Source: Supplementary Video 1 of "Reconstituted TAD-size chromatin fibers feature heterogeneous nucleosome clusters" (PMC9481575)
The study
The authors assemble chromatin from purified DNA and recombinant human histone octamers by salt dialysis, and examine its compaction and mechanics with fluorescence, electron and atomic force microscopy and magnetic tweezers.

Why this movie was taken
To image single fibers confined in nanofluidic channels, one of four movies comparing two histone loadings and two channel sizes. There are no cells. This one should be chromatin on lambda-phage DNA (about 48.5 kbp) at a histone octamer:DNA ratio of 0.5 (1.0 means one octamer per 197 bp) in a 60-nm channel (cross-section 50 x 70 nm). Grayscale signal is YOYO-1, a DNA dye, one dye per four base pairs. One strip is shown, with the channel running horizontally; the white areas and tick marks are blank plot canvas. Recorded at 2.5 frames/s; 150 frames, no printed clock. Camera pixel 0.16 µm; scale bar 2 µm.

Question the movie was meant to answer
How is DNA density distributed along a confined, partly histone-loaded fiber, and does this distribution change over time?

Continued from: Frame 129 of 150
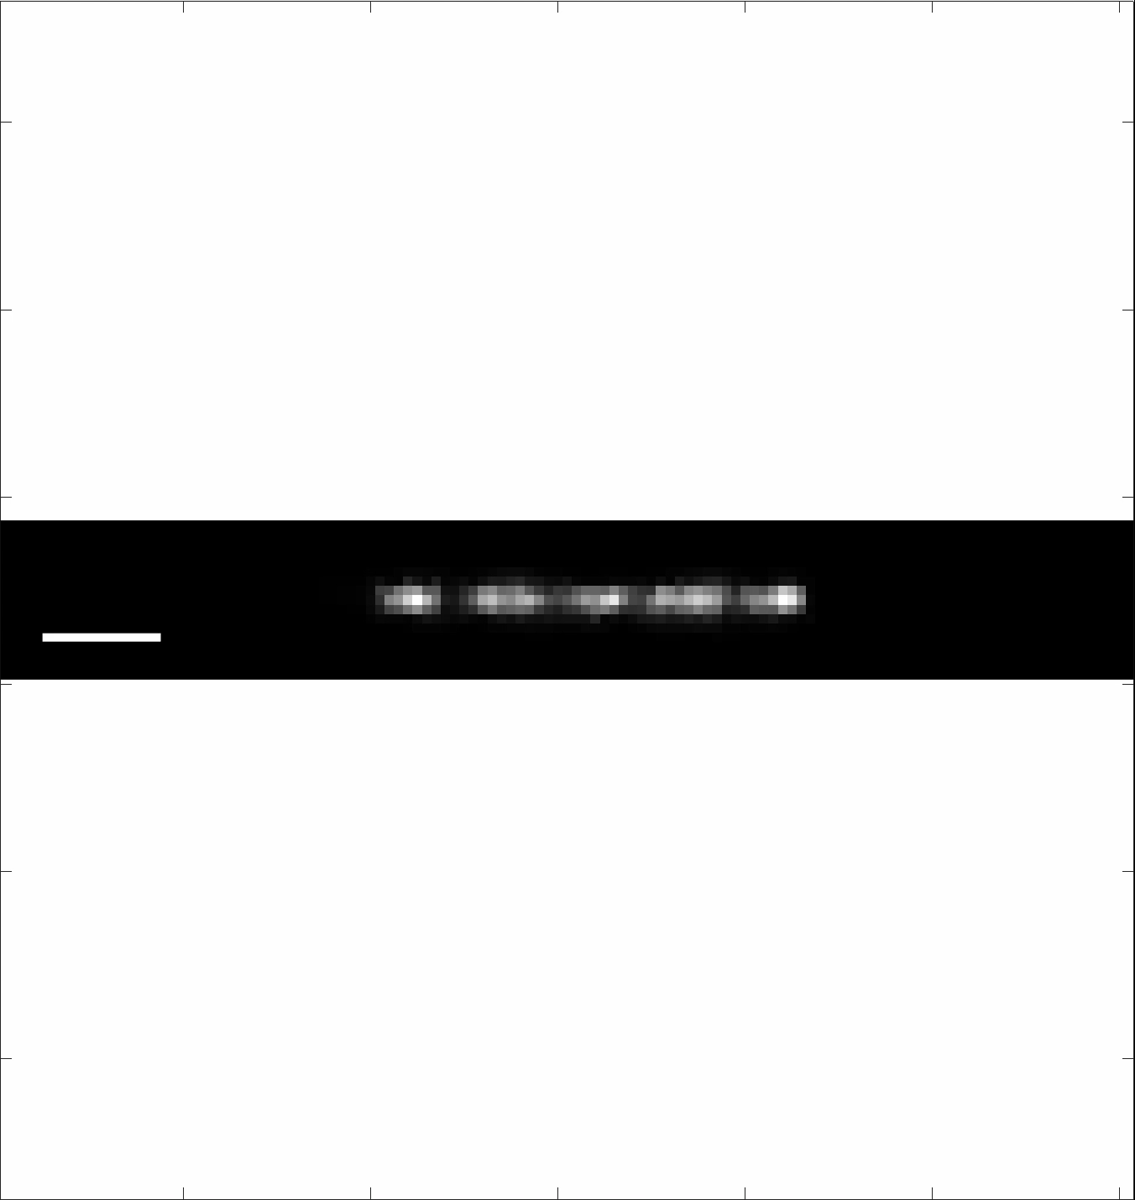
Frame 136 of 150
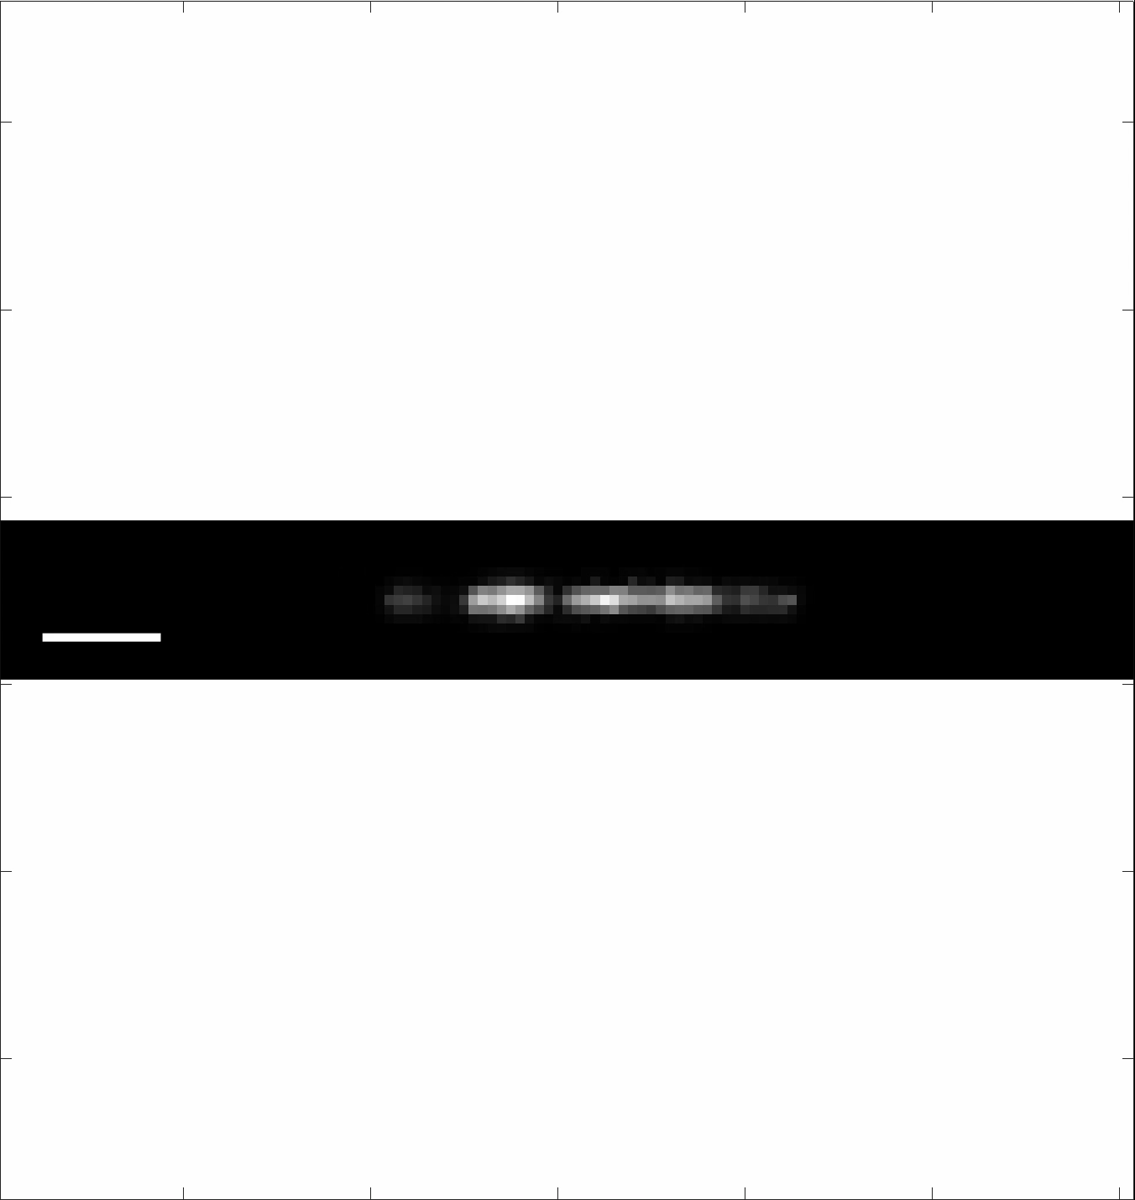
The fiber shifts its DNA inward within 2.8 s, ending its brief five-domain state and restoring the second focus as the densest region. The terminal domain loses its prominence first, within 0.4 s, while the middle focus and far cluster gradually join into one continuous domain about 1.3 µm long between peaks.

The first focus leads or equals the second for over a second, then drops sharply within one frame step and keeps fading as the second strengthens. It falls below even the terminal domain, so rescaling alone cannot explain the loss. Its share of the DNA signal falls by about a fifth of the total, and the second gains only about half of that, with the rest appearing in the middle and far stretch. Some DNA probably returned across the short linker, reversing the exchange suggested earlier, and some may have passed on beyond the second focus, though the first focus may also simply have loosened. A thin gap still separates the second focus from the fused domain, so these compact regions have not merged.

Both ends remain nearly in place, with no clear net shortening. The second focus's recovery shows that its earlier loss was reversible: it re-forms readily although it is loosely held.

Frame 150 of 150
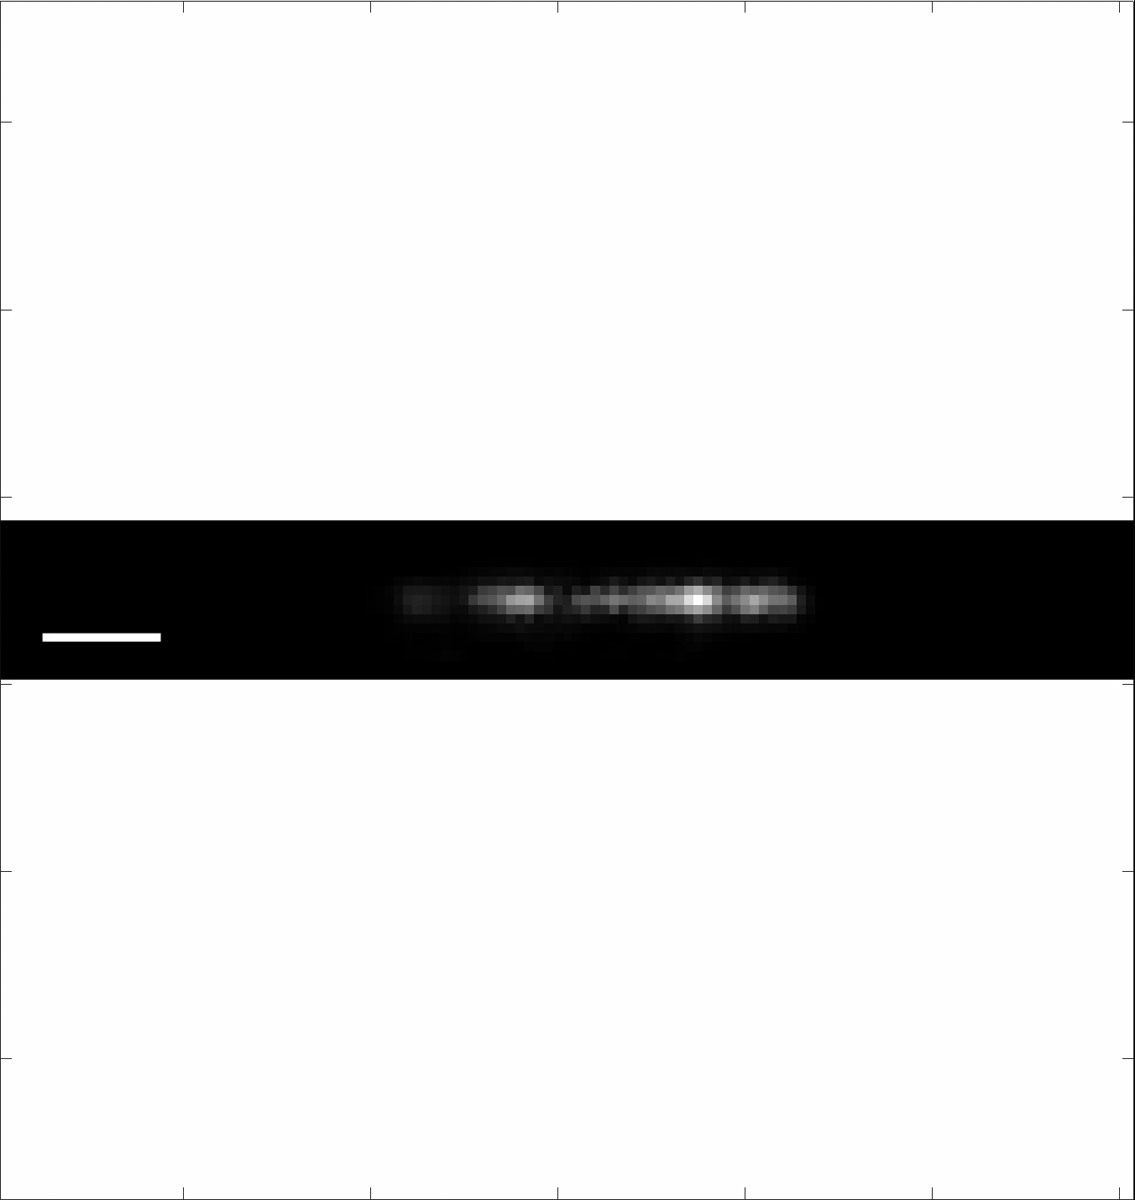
The fiber ends the movie by shifting its densest region from the second focus into the far half. The second focus dominates for most of these 5.6 s, while the fused middle-far domain first spreads almost evenly to the terminal end, then splits into three faint domains. In the last two seconds or so the far cluster gathers and becomes densest, as the second focus weakens and the first almost disappears. Because the far cluster overtakes the second focus, rescaling alone cannot explain this. DNA may have been drawn along the thin middle stretch, or each cluster may have loosened or gathered locally.

The far cluster forms about 3 µm beyond the second focus, less than in most earlier gatherings because the second focus now peaks on its side facing the far half. Measured from the first focus it lies nearly 5 µm away, close to where the far focus began and re-formed at about 37 and 44 s. This partly restores the idea of a preferred, probably nucleosome-rich gathering site, although it has also formed elsewhere. The ends stay nearly in place, within the clipping limit. Over the full minute, DNA density is uneven and keeps changing reversibly without visible net compaction, as expected for weak nucleosome contacts and mobile linker; histones themselves remain unseen.

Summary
The fiber is one lambda-DNA molecule partly wrapped into nucleosomes and stretched along a channel about as narrow as bare DNA's persistence length. Clusters of DNA, probably nucleosome-rich, alternate with thinner linker. Its parts can gather, loosen and slide, but cannot easily pass one another.

At the start two dense foci dominate one end, with a weaker far focus. By about 12 s a middle focus stands apart. Near 17 s the far half gathers into a dense domain, which loosens by 24 s. By 25.6 s four domains are about equally dense, and by 26.8 s the far one has dispersed, leaving the terminal domain dense. Between about 33 and 35 s the first focus drops from over a third of the DNA signal to under a fifth while the second rises from a fifth to nearly half. The second then dominates much of the rest, although the first returns briefly near 42–44 and 52 s. A dense far cluster forms near 37 s and again at 44 s, when it shifts toward the end. Around 51 s DNA is spread over five domains. At 59.6 s the far cluster is densest and the first focus is nearly gone. Thermal motion acting on weak contacts probably drives these changes. In short nucleosome arrays, stacking contacts last milliseconds to hundreds of milliseconds [PMC5770380], so clusters lasting seconds probably rest on many contacts.

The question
DNA density is clearly uneven: dense domains, often about 1.5 µm apart, are separated by thin stretches (frames 1, 32). The distribution also changes within seconds: the terminal domain rivals the leading pair in frame 68, the second focus dominates in frame 114, and the far cluster leads in frame 150. Each frame is scaled to its own brightest point, but these changes of rank survive that. Individual clusters come and go without clear net compaction; the dim first end and probable clipping at the other prevent a firm length measurement. The movie therefore answers the question clearly in relative terms, but only partly for mechanism: histones are unlabelled, the absolute amount of DNA is uncertain, and this is one fiber.

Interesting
First, the fiber barely travels along the channel, and domains re-form at similar places. In the companion movies a focus also holds its place for long stretches at ratio 1.0 in both channel sizes, whereas at ratio 0.5 in the wider channel the main domain wanders by more than 2 µm. Fixed positions could reflect nucleosome-rich segments along a fiber held to the wall, or uneven channel sites; frame alignment could also hide drift. Moderately sure of the pattern, unsure of the cause. Test: move the same fiber along the channel, using labelled histones and sequence markers.

Second, the first focus averages about a third of the DNA signal in the first 12 s but only about a tenth in the last 14 s, with most of the loss near 34 s. This might be DNA passing to the second focus, slow unravelling or nucleosome loss at that end, dye effects, or a long-lived fluctuation. Sure of the relative change, unsure of the cause, because the focus twice returned. Test: record for longer with fixed scaling, total intensity and labelled histones.

Third, the far cluster's share of DNA loses its memory within about 1 s, while the first focus keeps its share for several seconds. Its fastest gathering and loosening steps are about equally quick. This might mean fewer or weaker contacts in the far half, or more slack linker there. Low confidence from one fiber. Test: image faster, vary salt, and compare with bare DNA and tailless histones.

